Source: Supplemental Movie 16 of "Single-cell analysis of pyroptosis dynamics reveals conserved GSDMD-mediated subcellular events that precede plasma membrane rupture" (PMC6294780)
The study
The authors trigger pyroptosis, a lytic form of regulated cell death, in primary mouse bone marrow-derived macrophages through several inflammasomes, and follow single cells by live spinning disk confocal microscopy.

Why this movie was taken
It follows calcium and membrane permeability when the NLRC4 inflammasome is activated with FlaTox (anthrax protective antigen plus LFn-FlaA, which delivers Legionella flagellin into the cytosol). Macrophages (B6 Nlrp1b+) were preloaded with Fluo4 (green, brighter when calcium rises) and imaged in medium containing propidium iodide (PI, red; a DNA dye that intact cells exclude). Left: DIC; right: fluorescence, maximum intensity projection. Two cells are shown; by analogy with the companion movies the upper row is probably mock-treated and the lower row FlaTox-treated (this movie's own legend was not available). The clock, read as h:min, runs from 00:00 at the start of imaging to 01:09 over 70 frames, so about 1 min per frame, although the matching figure legend says 1.5 min. Scale bar 10 µm.

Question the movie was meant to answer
Do the calcium and PI signals change in each cell during the recording, and if so when, where and in what relation to each other and to cell shape?

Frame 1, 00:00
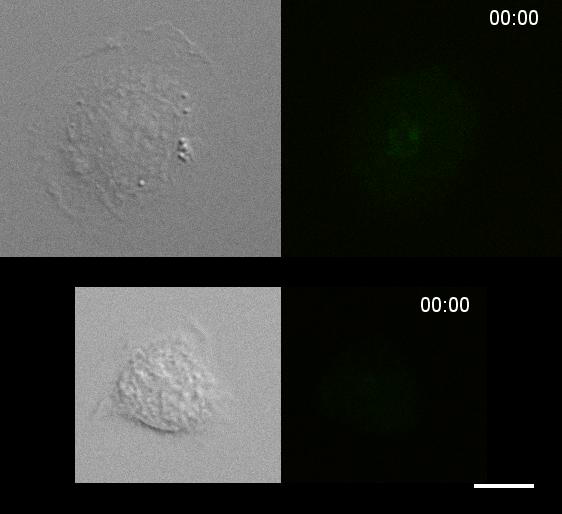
Both macrophages still hold the steep calcium gradient of living cells: pumps and a sealed plasma membrane keep cytosolic calcium near 100 nM against roughly millimolar levels outside, so Fluo4 is only faint in each. No PI signal is visible, so neither nucleus is detectably accessible to the dye.

The upper cell, probably the mock control, is well spread, with thin ruffled margins around a granular, organelle-rich centre. Its Fluo4 is slightly stronger in a small central patch, perhaps dye trapped in organelles. The lower cell, probably FlaTox-treated, is more compact and coarsely textured, with fine processes at its edge; that may be ordinary variation rather than early injury. Because Fluo4 is not ratiometric, its dimmer signal need not mean lower calcium.

From other work, protective antigen carries flagellin into the cytosol, where NAIP5 binds it and assembles NLRC4. Caspase-1 then cleaves gasdermin D, whose N-terminal fragments form plasma membrane pores roughly 20 nm wide. Such pores should admit calcium and PI, and water following ions can swell the cell until it lyses. Membrane repair, itself calcium-driven, can oppose this. The movie tests whether calcium entry precedes or accompanies PI entry, and how each relates to the cell's change of shape.

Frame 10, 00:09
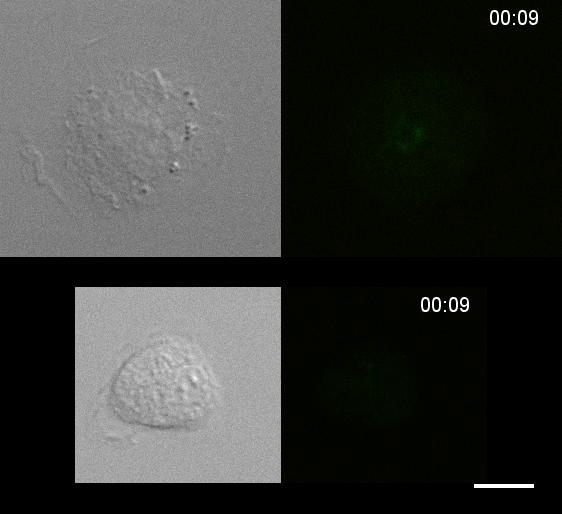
Both macrophages are still running their actin machinery and keeping their membranes sealed. The upper cell throws up ruffles at different stretches of its thin margin, each gone or reshaped within a minute or two. Such ruffling, known to come from Rac- and Arp2/3-driven actin assembly, needs ATP and intact membrane signalling. Its small refractile granules shuffle along one side, probably as vesicles or lipid droplets being moved about.

The lower cell also extends and withdraws thin veils, including a broad one at 00:08 that has largely receded by 00:09. This supports ordinary motility over early injury as the reason for its edge processes. Its outline is now smoother and a few vacuole-like bodies stand out, but it has not ballooned.

The lower cell has one brief calcium transient: its whole-cell Fluo4 is about half as bright again at 00:06 and back to baseline at 00:07. That recovery shows calcium clearance still working, and the cause could be ordinary signalling or, less likely this early, a short-lived pore. Neither cell shows a sustained Fluo4 rise or any PI entry; the upper cell's central patch persists. If FlaTox is acting in the lower cell, it is probably still upstream of lasting pore opening.

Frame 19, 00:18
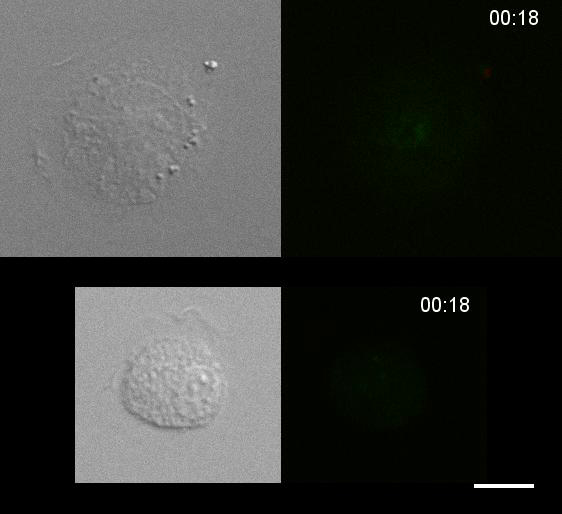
Both macrophages are still remodelling actin behind sealed membranes, so if NLRC4 signalling has begun in the lower cell, it has not yet produced detectable PI leakage. That cell keeps moving its protrusive activity around its edge: folds extend on one lower flank at 00:12, on the opposite flank at 00:14, then a thin fold and a broad veil on the far side from 00:15 to 00:18. Such switching probably reflects shifting sites of Rac-driven actin assembly. The cell body reshapes as the veils move, ending rounder but not swollen. The rounded compartment with a dense spot inside is probably the nucleus and a nucleolus, rather than the vacuoles I suggested earlier.

The lower cell has a second brief calcium transient at 00:11, similar in size to the one at 00:06 and fading over the next two minutes. Macrophages make such transients during ordinary signalling; in other work, freshly activated gasdermin D also gives passing calcium flares as pores open and close (PMC8748731), and one frame per minute cannot tell these apart. Fluo4 otherwise stays low in both cells.

The PI spot appearing at 00:18 lies beside the upper cell, near a newly arrived refractile particle; it is probably DNA-bearing debris from a dead cell. Neither macrophage's nucleus has admitted PI.

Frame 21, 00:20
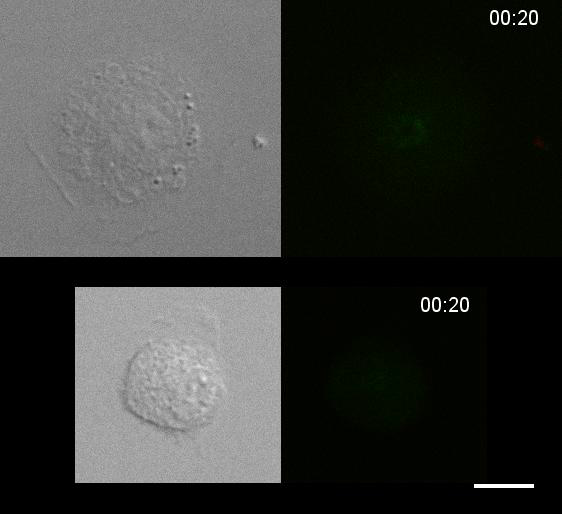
Both macrophages remain in the pre-lytic state, with actin turning over behind membranes that still exclude PI. In the upper cell, faint folds at the margin facing the particle at 00:19 give way by 00:20 to a long, straight fold on the opposite side, showing that this cell too can shift its site of protrusion within about a minute.

The lower cell keeps its veil on the far side, its crest breaking up and spreading outward. At 00:20 fine, bristle-like processes fringe the opposite flank, probably filopodia or retraction fibres left as that edge pulls in slightly. The cell body is not swollen.

The lower cell's Fluo4 creeps up, about 45% above its 00:16 level by 00:20, while the upper cell's stays flat. The level is still low and no higher than its earlier brief transients, but this time it has not fallen back. Calcium may be starting to leak in through a few unstable pores; a change in cell thickness as the body rounds could add to it. The PI spot travels with the refractile particle, roughly 9 µm per minute and with a change of direction, which strengthens the case for loose, dye-binding debris.

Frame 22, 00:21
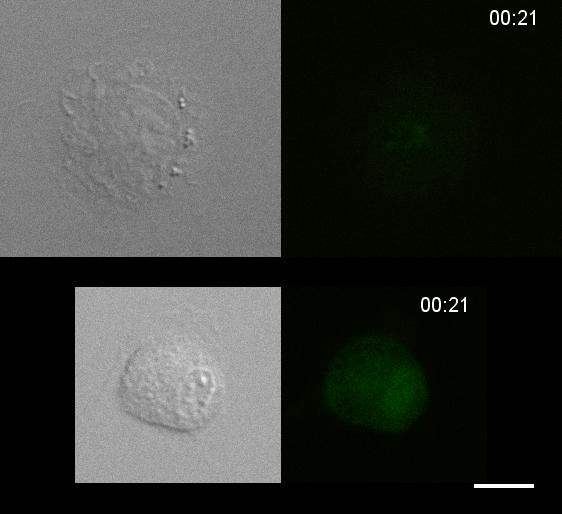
The lower macrophage's calcium control has abruptly failed or been overridden: within one frame interval its Fluo4 jumps from barely visible to bright across the whole cell body, far beyond earlier flicker. PI still does not enter, so detectable calcium rise comes before detectable PI uptake. The likely cause is the first gasdermin D pores, since the steep calcium gradient makes even a few pores count, whereas PI must accumulate on DNA to be seen. Release from internal stores or a brief signalling transient would look the same in one frame; persistence will help distinguish them.

Fluo4 is strongest on the side holding the probable nucleus, perhaps because calcium and dye pass through nuclear pores and few organelles exclude dye there, so this need not mark the entry site. The veil has faded and the bristles have largely gone, leaving a smoother edge without obvious swelling.

The upper cell's Fluo4 stays low while its straight fold disappears. The PI-positive particle has left, as expected of loose debris.

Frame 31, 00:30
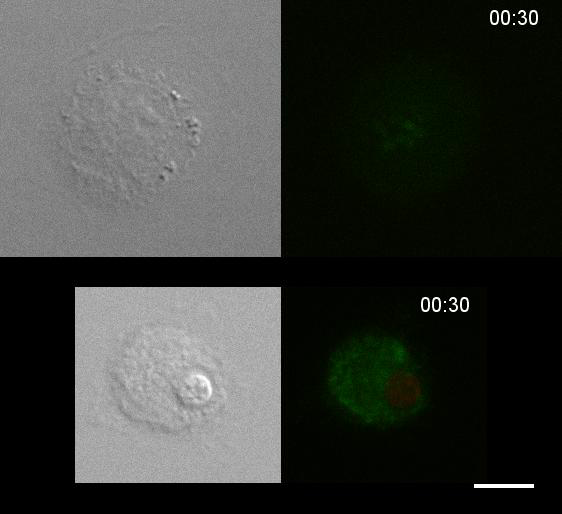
The lower macrophage's plasma membrane is now open to molecules as well as ions. PI is just detectable in the nucleus at 00:23, two minutes after the calcium jump, clear by 00:24, and strengthens steadily to 00:30. That order favours gasdermin D pores over a brief signalling transient, and it confirms the rounded compartment as the nucleus.

At 00:22, between the calcium jump and visible PI, the cell body pulls in, turns coarsely granular and is left with fine processes and lamella remnants around it. These may be retraction fibres, or the calcium-dependent filopodia that NAIP-NLRC4 and other inflammasomes trigger before lysis (PMC11695261). The body then flattens, loses relief and spreads again by about a fifth in area, probably as soluble contents escape. The nucleus changes from an oval to a smaller, round body that stands out, suggesting condensation. No large balloon forms.

Fluo4 falls by about a third to 00:23, most strongly in the nucleus. Calcium extrusion could explain this, but with PI entering, free dye is probably leaking out. From 00:24 Fluo4 climbs again, now patchy and cytoplasmic with the nucleus left dark, and by 00:30 its mean matches the 00:21 peak. This second rise probably comes from dye held in organelles exposed to high calcium, so Fluo4 no longer reports cytosolic calcium reliably.

The upper macrophage keeps ruffling, with low Fluo4 and no PI.

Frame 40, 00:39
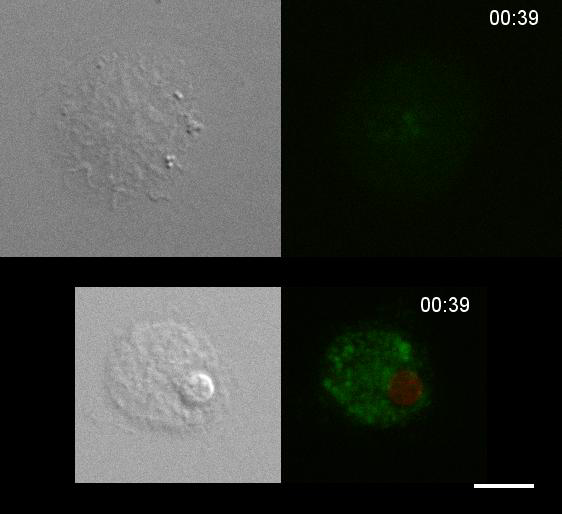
The lower macrophage stays permeable and is not resealing: its nuclear PI strengthens gradually from 00:30 to 00:39, with no sudden step, as expected if dye keeps entering through persistent openings and binding DNA. The nucleus remains round and prominent at about the same size, so any condensation was largely complete by 00:30.

Its remaining Fluo4 resolves from a patchy haze into brighter clumps, mostly at the cell's periphery, while the nucleus stays largely clear. This supports dye held in organelles rather than a new cytosolic calcium wave. The clumps probably brighten because calcium is entering those organelles, or because they are swelling or clustering; a loss of lysosomal acidity could also raise the dye's signal. The flattened body and its fringe widen only slightly, without a balloon, as if little osmotic drive remains once solutes can equilibrate.

The upper macrophage keeps throwing folds that change site within minutes, with low Fluo4 and no PI, so imaging alone is unlikely to explain the lower cell's death.

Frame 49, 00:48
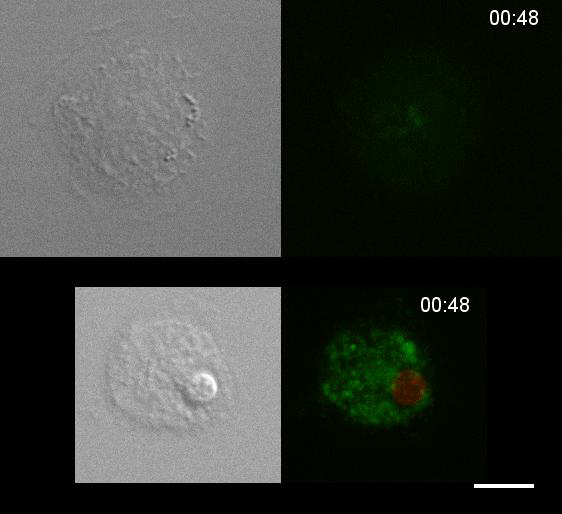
The lower macrophage now behaves as a permeabilised remnant rather than a cell still responding. Its nuclear PI is still climbing, by about a quarter from 00:39 to 00:48 but more slowly than before, probably because accessible DNA sites are filling; the nucleus stays round and about the same size. The flattened body neither balloons, retracts nor extends new veils, consistent with lost ion gradients and ATP, though neither is measured here.

Its residual Fluo4 keeps brightening and separating into discrete bodies with darker gaps between them. One compact spot, distinct from 00:44, stays in place through 00:48, while the large clump near the nucleus persists. This lasting, compartment-like pattern strengthens the case for dye held within organelles, which other work finds are retained in pyroptotic corpses (PMC10611922). Mitochondria, ER fragments or lysosomes are all possible, and no marker here distinguishes them.

The upper macrophage raises thin folds well beyond its granular centre, on opposite sides within minutes, revealing a broad, active lamella. At 00:47 its Fluo4 brightens across the cell by about half and is back down at 00:48, a brief calcium transient that an intact cell can clear. Its central Fluo4 patch looks slightly more broken into spots, and it still excludes PI.

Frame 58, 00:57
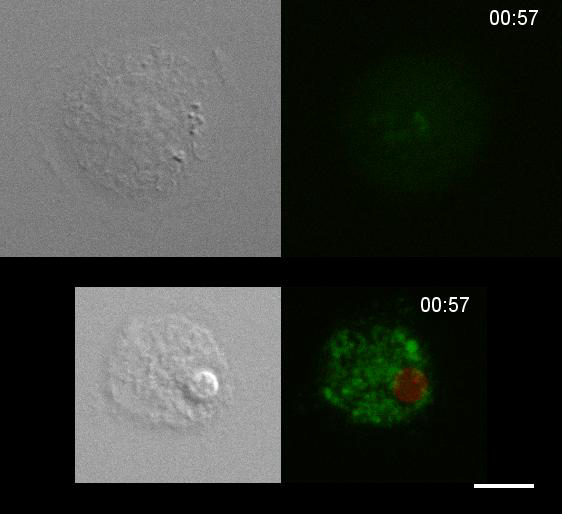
The lower macrophage's remaining compartments are still slowly rearranging or failing, although its plasma membrane shows no sign of recovery. Nuclear PI rises by about another sixth, ever more slowly, as expected while binding to accessible DNA approaches equilibrium, and the nucleus keeps its size. The compact Fluo4 spot seen since 00:44 fades between about 00:51 and 00:54, so that compartment probably ruptured, lost dye or calcium, or drifted out of the imaged volume. The clump near the nucleus persists and tightens into a rounder body, while Fluo4 near the opposite edge outlines dark, rounded gaps by 00:57. These may be swollen, dye-free vacuoles surrounded by dye-holding organelles. Such gradual, local changes need no active signalling, and the flattened body neither balloons nor retracts.

The upper macrophage still spends energy on actin remodelling: its folds shift from one flank at 00:51 to long, wavy crests elsewhere at 00:54, then to another side by 00:56. Its diffuse Fluo4 drifts slightly higher, with no abrupt calcium jump in this interval, and PI remains excluded.

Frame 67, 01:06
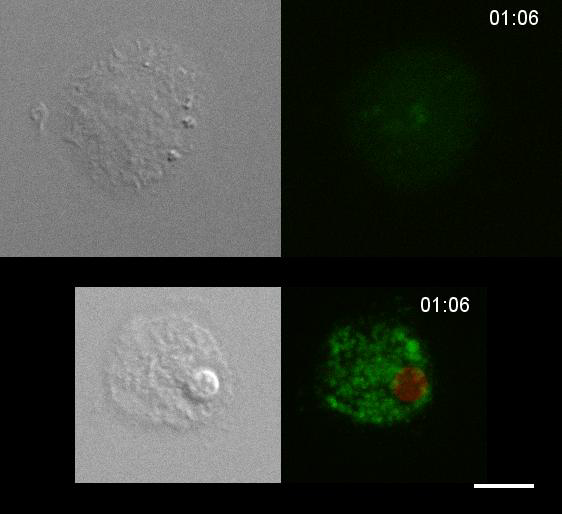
The lower macrophage has settled into a near-static remnant more than 40 minutes after PI first entered. Its nucleus keeps the same size and its PI creeps up by only about a tenth, while the flattened body neither resumes ruffling nor breaks apart, so lost barrier function and motility have not meant rapid disintegration; cytoskeletal remnants probably hold it together. The rounded Fluo4 clump near the nucleus persists, and a second bright deposit lengthens into a band along the edge of the body by 01:06, showing that some compartments still retain dye and can merge, move or brighten. Around the dark gaps near the opposite edge, the Fluo4 outlines become less ring-like, which weakens my suggestion of stable swollen vacuoles; they may simply be spaces between organelles.

The upper macrophage still throws folds along one margin between 00:58 and 01:04, a straight one on another flank at 00:59 to 01:00, then a curled one at 01:06, perhaps a ruffle closing into a macropinocytic cup, though no uptake is visible. At 00:59 its Fluo4 jumps by more than half across the cell and returns by 01:00, a second brief calcium transient that it clears without admitting PI. Its row of refractile granules spreads out after 01:00, probably through transport or cytoplasmic movement.

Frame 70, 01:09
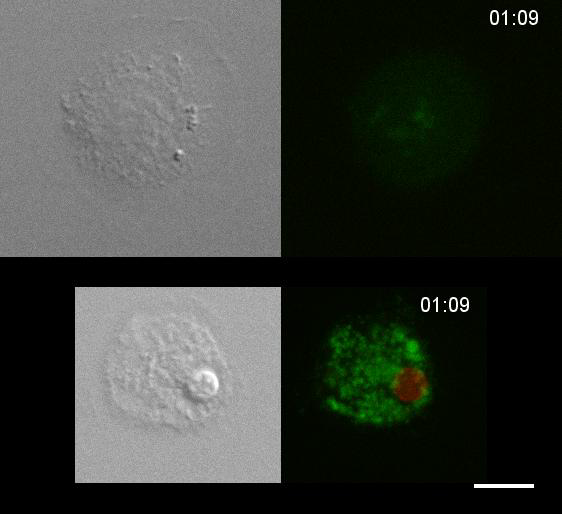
The lower macrophage remains a stable, permeabilised remnant: its nuclear PI has all but levelled off, the Fluo4-holding clump near the nucleus persists, and the flattened body is unchanged. With no resealing or renewed motility by the end of the recording, its loss of barrier function looks terminal.

The upper macrophage is still spending ATP on its actin. The curled fold of 01:06 is almost gone by 01:07, as short spiky folds rise near the granules; by 01:09 thin crests arc across the far lamella. Because the curl vanished without leaving a visible vesicle, a collapsing ruffle explains it as well as a macropinocytic cup. The granules draw together again, so their earlier spreading was reversible. Its Fluo4 is still dim but about twice its 00:20 level after a slow climb, perhaps continued dye processing or a modest calcium rise; PI is excluded.

Overall, in the one dying cell, calcium rose first, the body contracted a minute later, and PI became detectable two minutes after the calcium jump by the clock (three if frames were 1.5 min apart), with flattening and nuclear rounding following. The upper cell's calcium transients reversed within a minute and led to no PI entry. This fits gasdermin D pores, though the movie does not identify them.

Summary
A macrophage keeps cytosolic calcium low and excludes PI only while its plasma membrane is sealed and its pumps are powered. Until 00:20 both cells did this while ruffling, although the lower cell, probably FlaTox-treated, had brief calcium transients at 00:06 and 00:11 and a slow Fluo4 creep from about 00:16. At 00:21 it lost calcium control: Fluo4 rose about fourfold across the cell within one frame interval. At 00:22 Fluo4 dropped and the body contracted; PI was detectable in the nucleus at 00:23 and rose ever more slowly to the end, reaching about 60% of its final level by 00:39. The body then flattened and spread while the nucleus became a smaller, smooth, round body, without a large balloon. Fluo4 recovered from 00:24 in organelle-like clumps outside the nucleus, reaching nearly twice its 00:21 peak mean by 01:09.

From other work, NAIP5–NLRC4 activates caspase-1, which cleaves gasdermin D into pores roughly 21 nm wide that let calcium in (PMC8748731). The sequence fits that route, but the movie does not identify the pores. The upper cell, probably the control, kept ruffling and excluded PI throughout, with reversible calcium transients at 00:47 and 00:59.

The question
The movie answers this clearly for timing in one cell, and only partly for mechanism. In the lower cell Fluo4 jumps cell-wide at 00:21, the body contracts at 00:22, and PI is detectable in the nucleus at 00:23, two minutes after the calcium jump by the clock (three if frames were 1.5 min apart). Flattening and nuclear rounding follow to 00:30. The upper cell shows two one-frame Fluo4 transients, each about half again as bright as its neighbours or somewhat more, and a slow twofold drift, but no sustained jump and no PI uptake. So a calcium rise alone does not mark permeabilisation; its size, and the PI entry that follows, do. PI needs time to become detectable, so the gap is not proof that calcium entered first. A companion recording with the same layout shows the same order: Fluo4 surge, partial fall, PI a few minutes later, then a slow Fluo4 climb. One cell per condition, with treatments inferred, cannot establish cause.

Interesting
1. Fluo4 climbs from 00:24 to the end, in clumps, while the plasma membrane leaks. Some organelle membranes probably stay sealed around dye and meet high calcium; organelles are retained in pyroptotic corpses (PMC10611922). Energised mitochondrial uptake is less likely, because TMRM is lost around dye entry in the study's FlaTox companion movie. The upper cell's Fluo4 also drifts up, so part of the late rise may be dye handling. I am moderately sure of the retention, less of the cause. Organelle markers and a calcium-insensitive dye loaded alongside Fluo4 would test it.

2. The nucleus turns from an oval into a smaller round body, about 5.6 µm across, by 00:30, then keeps its size. Chromatin may condense, or the nucleus may detach from a failing cytoskeleton. The shape change is clear, its cause uncertain. Labelled histone and lamin, with calcium chelation or actin stabilisers, could separate these.

3. The lower cell's body contracts at 00:22, one frame after the calcium jump and before visible PI, leaving fine processes around it; its veil was already breaking up at 00:20. Calcium may drive cortical contraction, and the processes could be retraction fibres or the gasdermin D- and calcium-dependent filopodia reported in pyroptosis (PMC11695261). One event could be coincidence. Imaging every second with an F-actin reporter, in calcium-free medium and in gasdermin D-deficient cells, would test the link.

